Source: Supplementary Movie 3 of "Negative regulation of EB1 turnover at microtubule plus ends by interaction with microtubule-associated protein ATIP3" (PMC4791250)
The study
The authors ask whether ATIP3, a microtubule-associated protein encoded by the candidate tumor suppressor gene MTUS1, interacts with EB1, a protein that binds growing microtubule ends, and what this means for microtubule dynamics. They use binding assays, fixed-cell staining and live imaging of human cell lines.

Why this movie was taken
To follow ATIP3 in living cells. HC7 cells are human MCF7 breast cancer cells stably expressing moderate, near-endogenous levels of GFP-ATIP3; parental MCF7 cells have undetectable ATIP3. The single grey channel is GFP-ATIP3; no separate tubulin or EB1 marker is shown. Imaging is by TIRF (100X lens), which favours the region near the coverslip. The series is described as 500 images streamed at 100 ms exposure, played at 30 frames per second; this file has 60 frames, so the real interval between them is uncertain. No scale bar or clock is printed.

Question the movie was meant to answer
Where is GFP-ATIP3 in a living cell, and how does its distribution change over time, if at all?

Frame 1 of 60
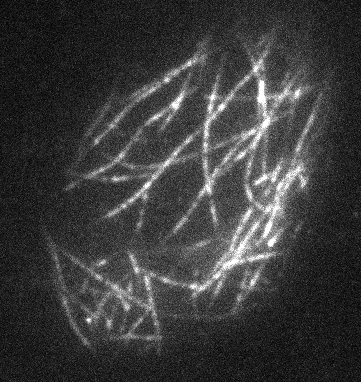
Microtubules in this living MCF7-derived cell carry GFP-ATIP3 along much of their visible length, so the protein reports a filament network even though tubulin itself is unlabelled. Microtubules are tubulin polymers whose plus ends normally alternate between growth and shrinkage. EB1 concentrates as short comets at growing ends, while lattice-binding proteins can coat the older polymer behind and often stabilise it. The movie asks which pattern ATIP3 follows, and whether it stays put, moves along the polymer or comes and goes as the polymer does.

At this moment ATIP3 is mostly lattice-bound: long, gently curved filaments cross the basal part of the cell, and no set of isolated, comet-like tips dominates. The coat is uneven, with beaded stretches and stronger segments where filaments cross or run together, notably along one side of the cell. These could reflect overlapping microtubules, bundling or locally denser ATIP3. A smaller mesh of short filaments and a few spots lies at one end, perhaps another part of this cell or a neighbour. Some filaments fade out; in TIRF this may mean they rise away from the coverslip rather than end. One frame cannot show whether any end is growing, or whether ATIP3 is exchanging.

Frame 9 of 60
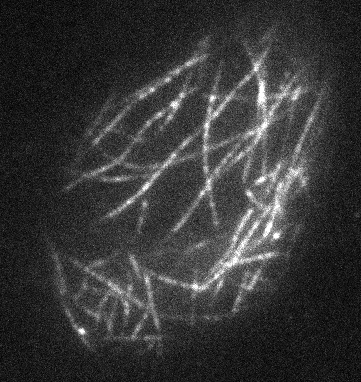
ATIP3 stays on the lattice of a persistent microtubule network: the long filaments crossing the cell keep nearly the same paths, with only slight bending, and no comets stream from their ends. That supports the lattice-bound reading. Persistent coats do not mean the same ATIP3 molecules stay bound, since exchange would be invisible here.

Selected ends are already changing. The tip of a short side filament, first seen against a long microtubule, draws steadily away from it, and the upright filament crossing the cell centre loses a little of its faint outer end. Both fit microtubules shortening from one end, though loss of ATIP3 or lifting out of the TIRF zone could look alike. By now the curved filament beside the dense bundle has kinked and a gap has opened at the bend, through severing, ATIP3 loss or a height change.

Two bright ATIP3 spots also move. The one beside the bundle advances onto a short coated tail, which shortens as it comes, so it may be another shrinking end. The other, in the small mesh, crosses to the outer filament and brightens there, with no clear coat along its way; it could be a carried particle or a short piece of polymer.

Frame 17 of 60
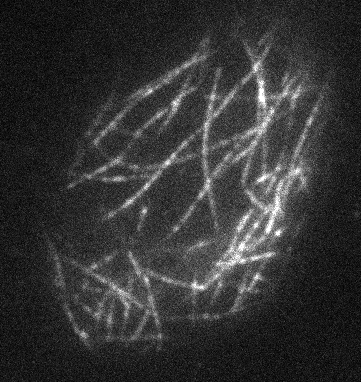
ATIP3 still coats a largely persistent microtubule lattice, with no procession of comets, while single ends keep retreating. The isolated short filament in the cell interior loses length steadily: its tip draws toward the other, nearly fixed end and brightens slightly as it goes. This could be depolymerisation with ATIP3 retained at the shrinking end, or a particle moving as the coat behind it is lost; without tubulin these cannot be separated. The upright filament in the cell centre shortens in the same way, but its tip is still faint, so retreat does not need a bright ATIP3 spot.

The gap in the curved filament beside the bundle weakens and reopens before the filament looks continuous again by now. That argues against the lasting severing or loss considered earlier; local ATIP3 binding, a small change in height within the TIRF zone, or regrowth would fit better.

The spot beside the bundle keeps moving outward. In the small mesh, a gap opens along the outer filament as the coat on one side of it draws back, by shortening or by two overlapping filaments parting. The bright spot farther along it creeps on a little and dims, probably by leaving the TIRF zone or losing ATIP3.

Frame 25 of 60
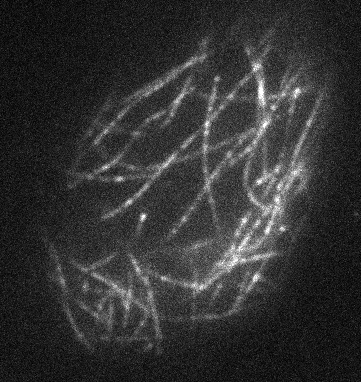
ATIP3 now gathers at retreating microtubule ends, while most of the lattice network holds its paths. The upright filament crossing the cell centre keeps losing length at the same end, and its formerly faint tip finishes as a small ATIP3 spot. The isolated filament's tip moves on at much the same pace and becomes far brighter than before, while its faint far end stays nearly in place. Shortening of a fixed polymer with ATIP3 collected at the shrinking end fits this better than transport of the whole piece, though a particle riding along it is not excluded.

A filament in the dense bundle also draws back to a brighter tip; shrinkage is plausible, but end tilt within the TIRF zone could look similar. The spot beside the bundle continues outward and dims, perhaps as its microtubule climbs away from the coverslip.

Near the opposite cell margin, ATIP3 brightens where a short filament meets a crossing one, but the outer end of the crossing filament keeps its place, so this is no evidence of growth. The curved filament by the bundle stays continuous as its sharp bend rounds out, suggesting a flexible, intact polymer whose load has shifted.

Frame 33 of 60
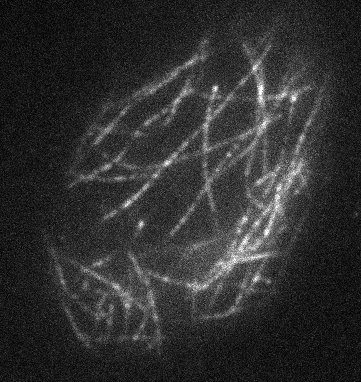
ATIP3-coated microtubules are shortening at several ends while the long lattice tracks hold. The upright filament in the cell centre keeps losing length from the same end, and ATIP3 brightens into a compact spot there while the shaft stays in place. A steady retreat on a fixed shaft fits depolymerisation, with ATIP3 retained or collected at the end, better than tilt or sliding. The isolated filament shows the same pattern: its bright tip advances while its far end hardly shifts, so little coated polymer remains.

A faint filament leading from the base of the dense bundle toward the small mesh fades over its far stretch while its coat strengthens nearer the bundle. No tip travels along it, so this is better explained by height within the TIRF zone or by ATIP3 binding than by shortening. The spot beside the bundle fades from view.

Near the opposite margin, a bright spot slides gradually inward along a short filament, onto the faint coat lying in its path, while the filament crossing it brightens without a comet. The curved filament by the bundle kinks again and dims at the bend, so its rounding was temporary.

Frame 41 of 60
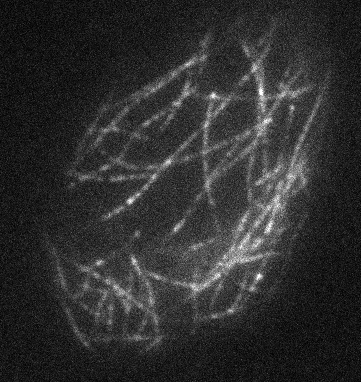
ATIP3-coated microtubules keep shortening one by one while the long lattice tracks hold. The upright filament in the cell centre retreats steadily at its spot-bearing end, the compact ATIP3 spot staying at the tip until it meets a faint crossing filament. Near the opposite margin, the spot sliding inward leaves no coat behind it and has filament only in front, so it is better read as another shrinking end. A further one shows where two long filaments cross beside the cell centre: the oblique filament first reaches past the crossing, and this protruding stub draws back, bright at its tip, until it almost meets the crossing by now. Retention of ATIP3 at depolymerising tips is the simplest explanation, though these could be minus ends or carried fragments.

The isolated filament is now little more than a dim spot that has moved on in the same direction, close to where its far end lay, probably a nearly dismantled polymer losing its ATIP3; exit from the TIRF zone remains possible. On a long diagonal filament, ATIP3 brightens over a short stretch near the free end as the coat farther back thins, through redistribution or a height change. Still no comets lead from the ends.

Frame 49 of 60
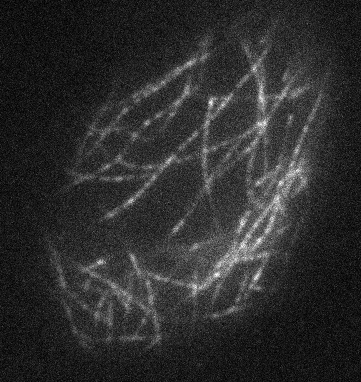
ATIP3-coated microtubules keep shortening at three tip-marked ends, and other microtubules in their path do not stop them. The upright filament's tip passes a faint crossing filament: its ATIP3 spot looks brightest where the two overlap and less compact as they separate by now, so part of that change comes from the overlap. The oblique filament's tip, which had been drawing in from beyond, lights up the crossing beside the cell centre and is just emerging on the inner side. The one near the opposite margin withdraws farther as its tip dims. The isolated filament's remnant spot disappears partway through, consistent with final disassembly, though release of ATIP3 or exit from the TIRF zone could look the same.

On the diagonal filament, the bright stretch near the free end persists and the coat farther back stays thin, so that uneven ATIP3 distribution is not a brief flicker. Beside the bundle, a bright spot gives way to a more continuous short filament.

At the margin beyond the long diagonal filaments, one filament faintly reaches farther outward without a comet, perhaps by growth or by entering the TIRF zone. Most lattice tracks persist, so ATIP3 remains mainly a lattice coat while selected ends change.

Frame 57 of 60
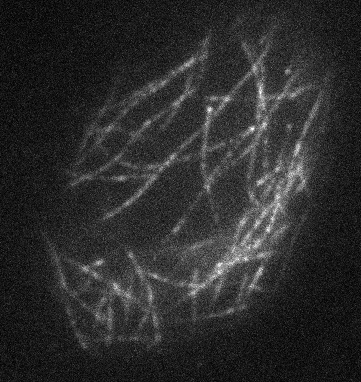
ATIP3-coated microtubules keep shortening one at a time. The oblique filament's tip, which has now passed the crossing beside the cell centre, moves clear of it as a bright ATIP3 spot: it travels slowly inward with coated polymer in front and a widening gap behind. That is the pattern seen on the upright filament, whose tip meanwhile retreats clear of the crossing filament and stands out again as a compact spot. Both ends keep their pace after passing another microtubule, so the crossings neither halt nor release them. The repetition strengthens the case for depolymerisation with ATIP3 kept or collected at the tip, though a cargo-like particle or a shrinking minus end is not excluded.

The tip near the opposite margin draws back a little more and stays dim, so the accumulation varies between ends. At that margin another ATIP3 spot moves the other way, toward the cell edge, at first with a faint streak in front and no coat left behind. It is therefore probably also a retreating end rather than a growing one.

Near the dense bundle, a short bright patch gives way to a longer, fainter filament, perhaps as more of it settles into the TIRF zone. The other long tracks largely hold, and lattice binding remains ATIP3's main pattern.

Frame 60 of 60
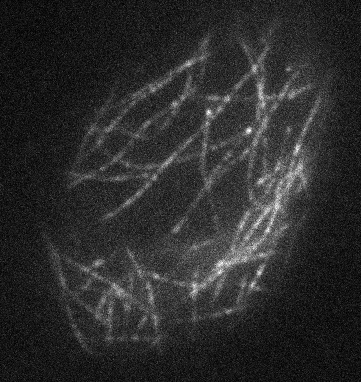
ATIP3 stays at two retreating microtubule ends as the movie closes. On the oblique filament beside the cell centre, the ATIP3 spot moves a little farther inward, frame by frame, and becomes more compact; coated polymer lies in front of it and the gap to the crossing widens behind. The upright filament's spot-bearing tip also draws back slightly. Both continue the steady-shortening pattern, with ATIP3 probably retained or gathered as polymer is lost, though without tubulin or a polarity marker, cargo movement and minus-end loss remain possible. The small spot near the opposite margin still creeps toward the cell edge, with no visible filament trailing it.

The upright filament's stretch beyond its lower crossing is much fainter than when the movie began, a gradual loss of coat or drift out of the TIRF zone with no tip moving along it. It does not change further here.

Across the movie, ATIP3 mainly coats a persistent microtubule lattice, with changeable accumulations at some apparently shortening ends and no EB1-like stream of comets. Whether individual ATIP3 molecules exchange remains unresolved.

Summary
Microtubules near the base of this MCF7-derived cell carry GFP-ATIP3 along their lattice, so the protein outlines a filament network. Most long tracks keep their paths from frame 1 to frame 60, while selected ends retreat steadily. The isolated interior filament draws away from a long microtubule from frame 1, shortens toward a nearly fixed far end, is little more than a spot by frame 33, and is gone by about frame 46. The upright central filament shortens from one end throughout; its tip is faint at first and bears a compact ATIP3 spot by about frames 25–33. A short filament near the opposite margin retreats from about frame 25. The oblique filament retreats from beyond a crossing from about frame 29, passes it around frames 43–49, and continues to frame 60. These four ends move at similar, nearly constant speeds. Depolymerisation with ATIP3 collected at the tip is the simplest reading. Overall signal falls by about a third, probably mainly by photobleaching. Without a reliable interval or scale bar, I cannot give physical shortening rates or call them truly slow.

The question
The movie answers partly: clearly for location, less so for change. ATIP3 lies along the microtubule lattice near the coverslip, unevenly and denser where filaments cross or bundle (frames 1, 17, 33, 49 and 60), as expected for a structural lattice protein [PMC8147298]. Its overall pattern persists, but it changes locally as filaments bend, fade or shorten, and it gathers at several retreating tips (most clearly frames 17–60). Apparent extensions are few, faint and uncertain, and none leads with a comet, so ATIP3 does not show an EB1-like growing-end pattern here. In the authors' companion two-colour movie of another cell line, EB3 comets lie at filament ends beyond much of the ATIP3 coat, which agrees. The movie cannot show EB1 binding, molecular exchange, end polarity, any pool deeper in the cell, or whether ATIP3 stabilises these microtubules, since there is no ATIP3-free comparison.

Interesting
1. ATIP3 forms compact spots at retreating ends, and on the isolated and upright filaments the spot grows brighter relative to the network as polymer is lost. That suggests collection, not just retention, and might slow the loss. A few other proteins, such as yeast Stu2, follow shrinking as well as growing ends [PMC12082346]. I am fairly confident of the pattern, but not of the mechanism; carried particles remain possible. Two-colour imaging with tubulin, and purified ATIP3 on depolymerising microtubules, would test this.

2. The retreats are steady: the upright and oblique tips pass other microtubules without stopping, and none of the four tracked ends is seen to regrow. Most tips move inward, but a spot beside the bundle (frames 1–30) and another at the opposite margin (about frames 42–60) move outward, so some ends could be minus ends. ATIP3 binds the depolymerising kinesin KIF2A in mitosis [PMC8147298]; a similar link here is a guess. EB3 comets to mark polarity, with KIF2A depletion, would test it.

3. ATIP3 brightness changes on persistent filaments: the curved filament by the bundle gaps, refills, then kinks and dims (frames 9–33), while the diagonal filament's bright end stretch, formed by about frame 39, lasts to the end. Binding could be dynamic or sensitive to curvature, though small height changes in TIRF are as likely. FRAP and single-molecule tracking, alongside a tubulin reference, would separate these.

